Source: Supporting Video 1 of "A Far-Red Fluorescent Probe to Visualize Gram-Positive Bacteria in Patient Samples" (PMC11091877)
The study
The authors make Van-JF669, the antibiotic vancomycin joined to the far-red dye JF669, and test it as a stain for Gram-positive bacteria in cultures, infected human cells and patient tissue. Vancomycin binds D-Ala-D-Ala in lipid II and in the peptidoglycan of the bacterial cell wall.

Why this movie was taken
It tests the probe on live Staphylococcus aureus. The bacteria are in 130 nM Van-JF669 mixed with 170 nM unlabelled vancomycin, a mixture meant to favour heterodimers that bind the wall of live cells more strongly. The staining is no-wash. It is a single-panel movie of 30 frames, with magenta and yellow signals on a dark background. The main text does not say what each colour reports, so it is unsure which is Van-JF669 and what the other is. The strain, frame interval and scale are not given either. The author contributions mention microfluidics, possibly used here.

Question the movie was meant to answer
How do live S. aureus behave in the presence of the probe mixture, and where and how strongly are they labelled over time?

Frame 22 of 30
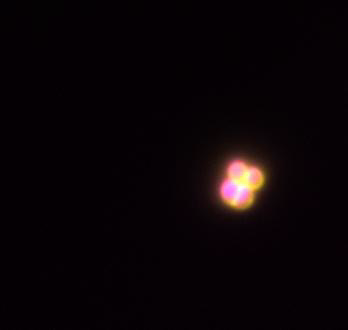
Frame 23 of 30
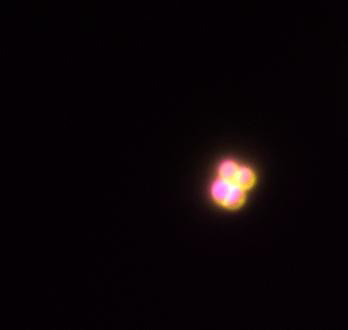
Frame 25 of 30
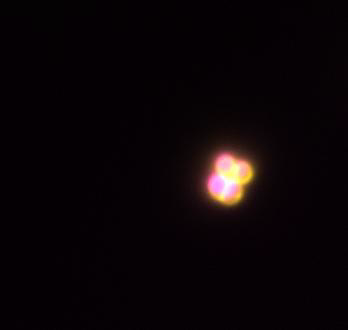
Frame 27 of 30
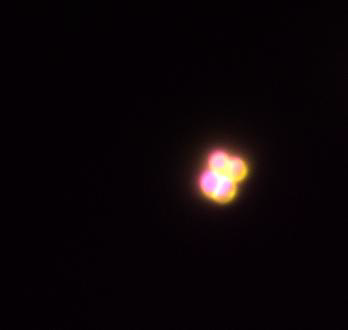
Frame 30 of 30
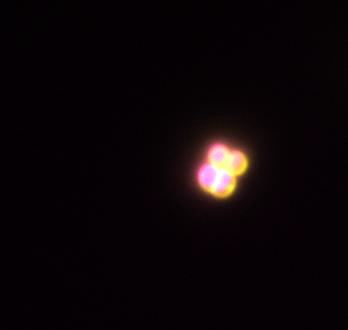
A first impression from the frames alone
A further septum may begin before the previous one has been cleaved. Frames: a rim spot becomes distinct around frame 25 and strengthens. By frame 30 a faint bridge joins it to the middle of the existing cross-wall, and the cell-body signal of that half looks divided in two. The parent outline has not split. Known: S. aureus usually separates before its daughters build the next septum, and multi-septate cells are typical when autolysins or separation are impaired. Inference: the septation cycle may run on without separation, perhaps because bound vancomycin slows wall hydrolysis. The bridge is visible mainly in the last frame and close to saturated structures, so uneven wall labelling remains possible.

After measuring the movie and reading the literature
Next cross-wall may start before cells split
In one half of one Staphylococcus aureus cell growing in a labelled-vancomycin mixture, a wall spot grows where the next cross-wall would be expected, before any split can be seen, which fits a step that S. aureus is already known to take before splitting, although the bridge across the cell is weak evidence.

S. aureus builds a flat cross-wall and then splits along it. The first reader proposed that one cell starts its next cross-wall before the last one is split, perhaps because bound vancomycin slows wall cutting. The deciding tests (a divisome or new-wall marker, raw channels, depth, a drug-free control) cannot be run here. Everything below concerns one half of one cell in one movie.

The rim spot is real. In the green channel, mainly wall signal, it rises from 18 grey levels at frame 20 to 59 at frame 30 and stays opposite the middle of the existing septum. It begins earlier than first reported.

The bridge is only suggestive. At 8 px from the septum it is at most 9 levels through frame 28, then 24 and 28 in frames 29 and 30. It rises faster than the spot, so scaled blur does not fit, and neither is clipped. Against it, the opposite half, with no visible septum, produced texture ridges of up to 20 levels in frames 17-20, similar to the bridge once brightness is considered; the bridge-to-lobe ratio was already 1.10 in frame 19, against 1.16 and 1.14 at the end; and focus improved slightly in the last frames. The claimed division of the cell body cannot be tested because red and blue clip.

Whether the cell is still unsplit is likely but not proven. The visible septum end has no notch above 0.54 px, but its other end is hidden, and a related outline test detected the known split of the upper cell in only 2 of 19 frames.

The best reading, about 55%, is the ordinary start of the next septum, perpendicular to the last, in a still attached sister. By eye, both earlier septa in this movie also went from rim spot to bridge, and one was followed by a split. Saraiva et al. showed in more than 300 cells that S. aureus sisters assemble the next divisome before septum splitting; PcdA marks the plane before splitting. What may be added is wall label crossing the half, in one cell. The source text does not mention it, though Figure 3B shows a cross-shaped pattern in a biopsy cell.

Cause is untested. The medium held 0.17 uM vancomycin near its 0.2 uM MIC and the lower cell showed no split for about 21 frames, nominally 2 min apart. But the upper cell split in the same medium, and the other movie is single-molecule blinking.

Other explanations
1) Local wall or label patch, with lumen texture and better focus making the bridge: about 25%. For: mirror-half ridges of up to 20 levels without a septum, sharpness rise in frames 28-30, a bright rim arc on the upper right cell. Against: fixed midpoint place, growth over 10 frames, bridge gain unlike scaled blur.
2) The halves have already separated but stay pressed together or tilted, so this is a normal septum after splitting: about 15%. For: inner end hidden, widefield, and the hull test flagged the known upper split in only 2 of 19 frames. Against: no visible opening of the lower pair by eye, outer notch at most 0.54 px.
3) Compression or clipping artefact: about 5%. Against: the spot is coherent over about 10 registered frames in an unclipped channel.
4) Separate question, cause: vancomycin slows splitting so that septation overtakes it: cannot tell. For: lower septum line visible by about frame 7-9 and no split seen by 30; 0.17 uM vancomycin versus MIC 0.2 uM. Against: the upper cell split in the same medium (1 of 2 cells split), and overlap occurs in S. aureus without the drug.

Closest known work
PMC7427965 (Saraiva 2020; passages opened) is nearest: S. aureus sisters assemble D-shaped early divisomes before septum splitting, perpendicular to the closing septum, in COL, JE2 and NCTC8325-4, more than 300 cells; it also cites packets when separation is impaired. Same: order and geometry. Differs: FtsZ, EzrA or FtsK markers at an early stage without vancomycin. Left as new: possibly wall label reaching across the half before splitting, in 1 cell, in a vancomycin mixture.
PMC10602043 (PcdA preprint; passages opened): PcdA marks the next plane before the cell splits. Differs: protein marker, not wall.
PMC4557339 (Monteiro 2015; passages opened): normal cycle in which a complete septum splits and the new cell then starts its septum; uses Van-FL with vancomycin. Differs: no overlap in the passages read.
PMC7679415 (abstract only): atl mutants form clusters. PMC7187620 and PMC6760813 (keyword search only, no match).

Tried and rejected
Blue-channel test of a divided cell body: clipped and blocky. Spot blur as sole source of the bridge: does not fit the unequal rise. Mirror half: no bridge in frames 29-30, but earlier texture ridges of up to 20 levels weaken the bridge; a faint rim spot there at frames 28-30 is too weak to use. Hull defects as a split test: dominated by cell contacts and blind to the known upper split in 17 of 19 frames. Profiles in frames 8-11 are not used because the cluster had a different shape before the upper cell split. First crops missed most of the cells and were repeated.

